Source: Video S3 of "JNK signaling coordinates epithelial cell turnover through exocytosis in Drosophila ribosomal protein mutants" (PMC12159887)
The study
The authors ask how JNK signalling, exocytosis, cell death and cell proliferation are related in the developing wing of Drosophila Minute/+ animals, which carry only one working copy of a ribosomal protein gene (here RpS3).

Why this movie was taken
Calcium is a known trigger of exocytosis, so calcium activity was filmed in living wing discs of several genotypes. This is a wing disc from a wandering third-instar larva, dissected and cultured in medium with low-melting agarose. Genotype: RpS3/+, nub-Gal4, UAS-Puc; Puckered (Puc), a JNK inhibitor, is overexpressed in the wing pouch. The calcium reporter GCaMP6m is expressed in the pouch and is brighter when calcium rises; it is shown in pseudo-colour (no colour key in the frames). Single panel, Leica STELLARIS confocal, one frame every 10 s. The matching figure uses projections of 3 confocal planes (4 µm). The Methods give 20 min of imaging, but the file has 297 frames, so total duration is uncertain. No clock or scale bar is visible.

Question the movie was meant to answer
What calcium activity, if any, occurs in the pouch cells of this genotype, where, and how long does it last?

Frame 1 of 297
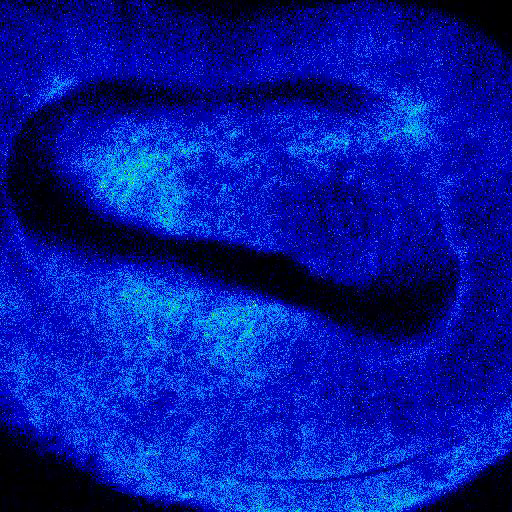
The wing pouch is a folded sheet of tall, tightly packed epithelial cells that will form the adult wing blade. In wing discs generally, these cells keep cytosolic calcium low by pumping it into the ER and out of the cell. IP3 receptors can release the ER store as brief spikes, and gap junctions can pass the signal to neighbours as multicellular flashes or waves. Here every cell has one RpS3 copy, a deficit known to cause proteotoxic stress, JNK activation and cell death. Puc, a phosphatase that inactivates JNK, is supplied in the pouch, so the movie asks what calcium activity remains when JNK is held down, and hence whether a calcium trigger for exocytosis is still available.

At this moment most pouch cells appear to be near resting calcium: GCaMP6m is low and grainy across the tissue, and no single cell or sharply bounded group stands out as firing. Broad, soft-edged patches on both sides of the dark, curved band are moderately brighter. They could be modestly raised calcium, but uneven reporter expression or more tissue in the focal planes would look the same; only change over time can separate these. The band is probably a fold or lumen, or tissue outside the imaged planes, rather than calcium-poor cells.

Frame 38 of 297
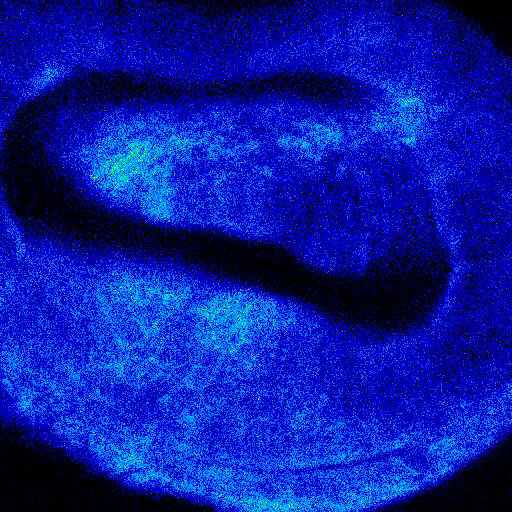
A pouch cell probably fires within the first seconds of the movie, but most of the tissue stays close to resting calcium for these roughly six minutes (37 intervals of 10 s). GCaMP6m flashes in a small, sharp profile near the wide end of the dark band, inside the enclosed region, at frame 2 only, and is back to background at frame 3. A jump and return within 20 s fits a brief release from the ER and rapid clearance. Its neighbours do not follow, so the signal is not passed on through gap junctions.

Weaker candidates follow: small spots in the dim central part of the enclosed region at frames 12–13 and 17–19, and one below the band at frames 25–26. Each lasts 20–30 s and stays in place, although noise is not excluded for the faintest. No multicellular flash or travelling wave appears.

The broad, moderately bright patches keep their place and strength while the disc drifts slightly. In wing discs with weakened IP3-receptor function, local bursts of a few cells last about 44 s on average (PMC4980486), so such persistence makes these patches unlikely to be bursts. Uneven reporter level or tissue depth is the simpler explanation, though a steady, modestly raised baseline remains possible.

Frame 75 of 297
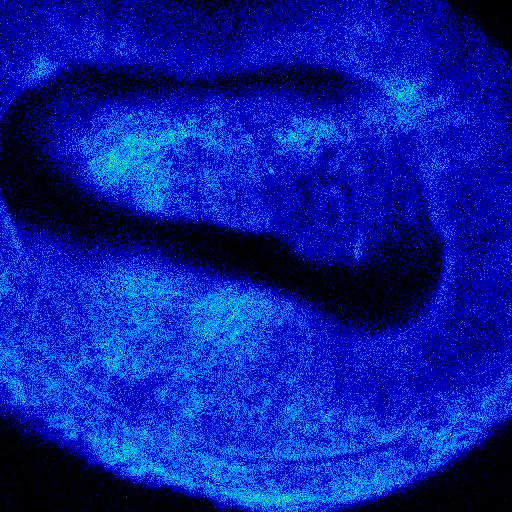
The pouch remains near resting calcium for another six minutes or so, with activity limited to faint, isolated events the size of a single cell profile or smaller. The clearest are two small GCaMP6m spots, one in the dim part of the enclosed region at frames 60–62 and one in the outer pouch at frames 63–65. Each rises and is gone again within about 30 s, which fits a short ER release followed by pump-driven clearance. A fainter spot on the rim of the band at frame 57 lasts one frame and is close to noise.

At frame 75 a narrow, elongated profile brightens slightly where the enclosed region borders the dark band. A faint streak was already there, and the change is weak, so it may be a small release in one tall epithelial cell cut lengthwise or only a fluctuation.

None of these events recruits neighbours, so any release seems to stay within the cell rather than spread through gap junctions. The broad brighter patches have now persisted for about 12 minutes, further favouring uneven reporter or tissue depth over spiking.

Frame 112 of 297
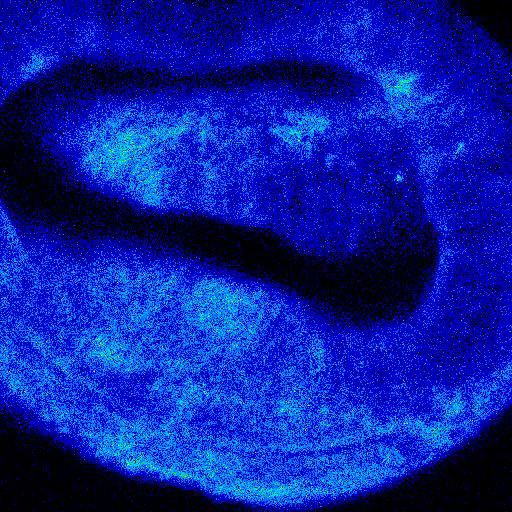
Pouch cells now show two kinds of calcium event: a short burst, and small sites that stay active for a minute or more. The burst is at the enclosed region's border with the dark band. After the slight flicker at frames 75–76 the profile returns to background at 78–79; then GCaMP6m rises more brightly and broadly at frames 80–81 and has gone by 82. Lasting about 20 s while nearby tissue holds steady, it fits ER release and fast clearance in one cell or very few.

A very small spot within the bright patch of the enclosed region comes on at frame 87, falls to background by 94, then returns from 95 to 105. A second spot, beside the enclosed region near the wide end of the band, switches on within one frame at 97, fades by 103, and returns from 104 onward. Fast onset, slower fading and re-ignition at a fixed place suggest repeated calcium rises in a small cell profile or a dying-cell fragment.

Part of the bright rim patch at the end of the band also brightens at frames 108–111. Faint foci appear at frame 112, one in the outer tissue and one elongated in the pouch below the band. No multicellular wave appears.

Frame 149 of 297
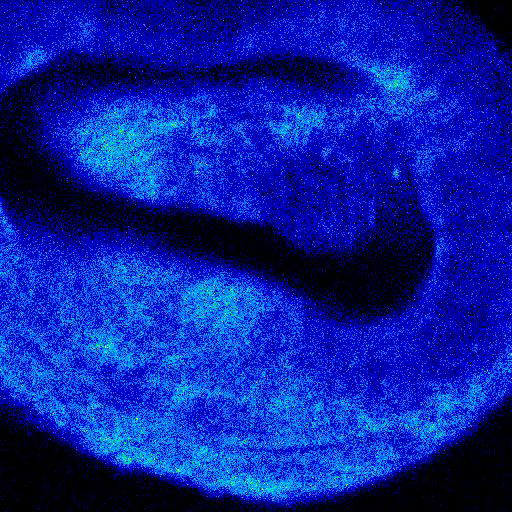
The strongest calcium rise so far occurs at the outer rim of the dark band, so strong calcium release is still possible in this tissue with Puc expressed. GCaMP6m is at baseline at frame 133 and high at 134; the active area then grows along the rim to about five times its first size by 138–140 and fades to near background by 144–145. Onset within 10 s and a total of about two minutes fit ER release followed by clearance. The stepwise growth suggests that one or a few neighbours were recruited, probably through gap junctions, before it stopped.

A few tens of seconds earlier, a wider group of cells at the outer edge of the band's wide end lights up at frame 128 and is gone at 129. Only a weak rise preceded it, around frames 118–122. A smaller part of the rim patch, apart from the strong event, stays active from about 114 to 127. These are short-range multicellular transients that do not become a wave. Smaller single-cell events come and go at 127–128, 133, 136 and 141–143.

The tiny spot beside the enclosed region disappears at 114–116 and 143–146 but returns each time at the same place, more like repeated rises in one small profile than a drifting body. The broad patches remain steady.

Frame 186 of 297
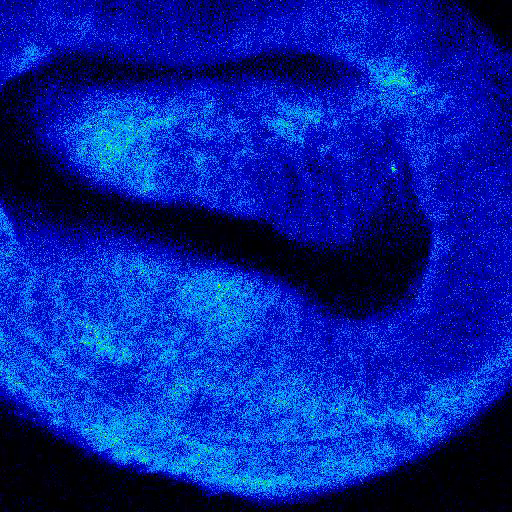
A cell or small cluster at the lower edge of the enclosed region's bright patch, next to the dark band, fires twice in quick succession, the strongest activity of these six minutes. GCaMP6m there jumps at frame 169, almost returns to its usual level at 170, rises higher at 171–172 and is down again by 173. Two releases within about 40 s could be one cell firing again before its ER store is spent, or adjacent cells firing in turn. Tissue farther away does not brighten.

Two other events appear at frame 167: a part of the rim patch active earlier brightens for a single frame, and a slender profile in the dim central part of the enclosed region is briefly raised. Both fit releases of 10–20 s, and their shared timing may be chance. Two small spots in the outer pouch flash at frame 158 only.

A small focus within the broad patch below the band flickers at 159–161 and is persistently present from about 168, with a brighter neighbour flaring beside it at 175–177. The tiny spot beside the enclosed region keeps switching off and on. Both sites outlast ordinary local bursts, and stressed or dying cells with repeated calcium rises could explain them. No wave appears.

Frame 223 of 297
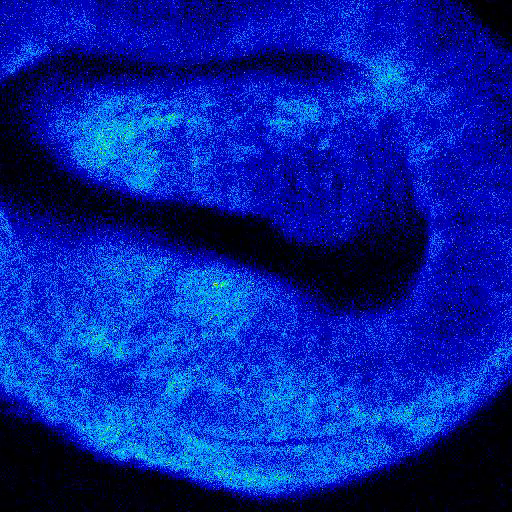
The tiny spot beside the enclosed region now goes through its largest and most sustained calcium rise. GCaMP6m climbs from frame 186, stays high and wider until about 211 with its maximum near 200, and is gone by 213, more than 19 minutes after it first appeared. It keeps its place and nearby tissue holds steady, so neither drift nor a general focus shift explains this. A small stressed cell or dying-cell fragment may have held raised calcium, then cleared it or lost its reporter.

At the enclosed region's lower edge on the dark band, a different profile from the earlier one switches on within one frame at 198. It weakens slightly, becomes brighter and broader at 202–203, and fades by 206. This rise of about a minute, with a second peak, could be two releases in one cell or recruitment of a close neighbour. A small focus in the outer pouch is active from 192 to about 207.

Shorter events occur at the outer edge of the band's wide end (195–196), in the rim patch (196, weakly), near the outer tissue (200–202), and as a one-frame glow inside the band's closed bend (220). The focus within the broad patch below the band persists, varying in strength and now clearly double. No wave appears.

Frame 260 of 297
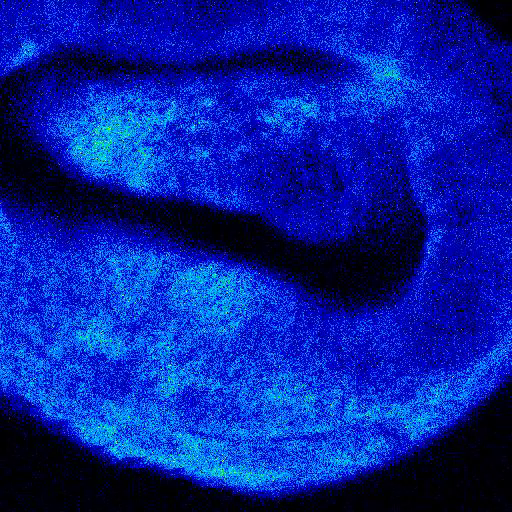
The longest-lived site still active, the double focus within the broad patch below the band, now winds down. Its two adjacent points are brightest near frames 229–231, then weaken, and little is left by 249. Having been persistently present since about frame 168, it lasted more than 13 minutes. In wing discs with weakened IP3-receptor function, local bursts last about 44 s on average (PMC4980486), so this is not one such burst. Repeated small releases, a prolonged rise in stressed cells or dying-cell fragments could explain it.

The largest brief event is at frame 227, when an elongated group in the enclosed region's bright patch lights up for one frame, close to the place that fired twice about ten minutes earlier. That border may hold excitable cells, or lengthwise-cut cells may simply be easier to see there.

A soft glow inside the wide end of the dark band lasts from about 233 to 236. It is probably a brief calcium rise in a cell just outside the imaged planes, supporting the idea that the band is not free of reporter-bearing tissue. A small spot below the wide end of the band brightens at 247–248. None spreads visibly. The tiny spot beside the enclosed region does not return, and the broad patches stay steady.

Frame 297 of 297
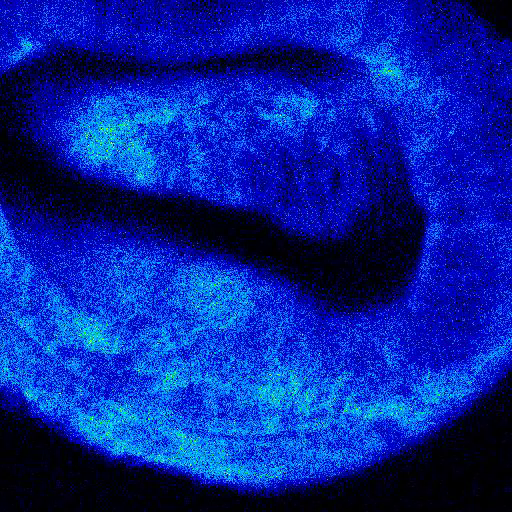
Pouch cells end the movie with a run of strong, very short calcium bursts rather than falling quiet. An elongated profile along the enclosed region's border begins to brighten at frame 270, is intense at 271 and is gone at 272. A small spot below the band flashes at 267. Then several sites fire in the last eight frames: a point in the enclosed region (290–291), a slender streak below the band (293), a patch in the tissue just outside the band (294–295) and another in the enclosed region's corner (296, nearly gone at 297). Each lasts 10–20 s and lies apart from the others, so these look like separate local releases, not a wave. The outer pouch also brightens slightly, by about 3%, as tissue borders sharpen. A small focus shift explains that better than a tissue-wide calcium rise, but not these sharp on-and-off events.

Overall, cells with Puc expressed still produce sparse, local rises, most lasting 30 s or less, some reaching one to two minutes, with two small sites active far longer and no wave crossing the pouch. Calcium release is therefore not abolished, so a local trigger for exocytosis could remain. Whether Puc changes it needs several discs per genotype. These durations assume 10 s intervals; if the file spans 20 minutes, they would be about 2.5 times shorter.

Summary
Wing disc cells generally keep cytosolic calcium low by pumping it into the ER and out of the cell. IP3 receptors can release the ER store as spikes, which gap junctions may pass to neighbours. In this RpS3/+ pouch, with JNK held down by Puc, most cells stayed near resting calcium for about 49 minutes at 10 s per frame. Local GCaMP6m bursts interrupted this baseline from frame 2 to the last frames. Most lasted one to three frames. The strongest began at the rim of the dark band near 22 min (frame 134), grew to about five times its first area within a minute and faded within two, suggesting release, short-range recruitment and clearance. A wider group flashed for one frame at 128. A site beside the bright patch fired twice at 169–172, and several separate sites fired at 290–296. Two small sites lasted far longer: a spot beside the enclosed region (about 16–35 min, on and off) and a double focus below the band (about 28–41 min). Broad brighter patches persisted throughout, probably reflecting reporter level or tissue depth. Slight late outer-pouch brightening probably reflects focus.

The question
Pouch cells of this genotype show sparse, local calcium rises and no wave crossing the pouch. Of about 43 rises above a fixed threshold, 23 appear in a single frame and 34 last 30 s or less. This resembles the short, few-cell bursts described in wing discs with weakened IP3-receptor function, about 44 s on average (PMC4980486), more than the waves that take minutes to cross a disc. They occur at the band's rim (108–127, 134–145, 167), the band's wide end (128), the enclosed region's borders (80–81, 169–172, 198–204, 271) and scattered pouch sites. Longer activity lasts over 19 minutes (97–212, with gaps) and over 13 minutes (168 to about 249). Companion movies of one wild-type and one RpS3/+ disc also show scattered local bursts without a pouch-wide wave. Reporter brightness differs between the discs, so rates cannot be compared, and one disc cannot show whether Puc changes calcium activity. If the file spans 20 minutes, durations shrink about 2.5-fold.

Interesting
1. Some places fired more than once: the rim patch (108–111, 114–127, 167) and the lower edge of the enclosed bright patch (169, 171–172, with a near neighbour at 227). One cell may refill its ER store, or neighbours may fire in turn. Recurrence is fairly secure; a single-cell source is not. Imaging with a membrane marker, then knocking down the IP3 receptor or SERCA, would test this.

2. Two small sites outlasted ordinary bursts. They could be stressed or dying cells, meaning some stress persists despite Puc. In the companion RpS3/+ movies with SYTOX, which appear to show the same disc, about 85% of bright GCaMP puncta coincide with the dead-cell dye. Those puncta are nearly steady, however, whereas the spot beside the enclosed region switches on and off, and dye bleed-through is possible. Confidence is low; live caspase and membrane-integrity reporters in this genotype would help.

3. The strong rim event spread a short way and stopped, and the group at frame 128 cleared within one frame. Local gap-junction passage that fails to sustain a wave would explain this. Imaging faster, with innexin-2 knocked down, would test whether such groups shrink to single cells.

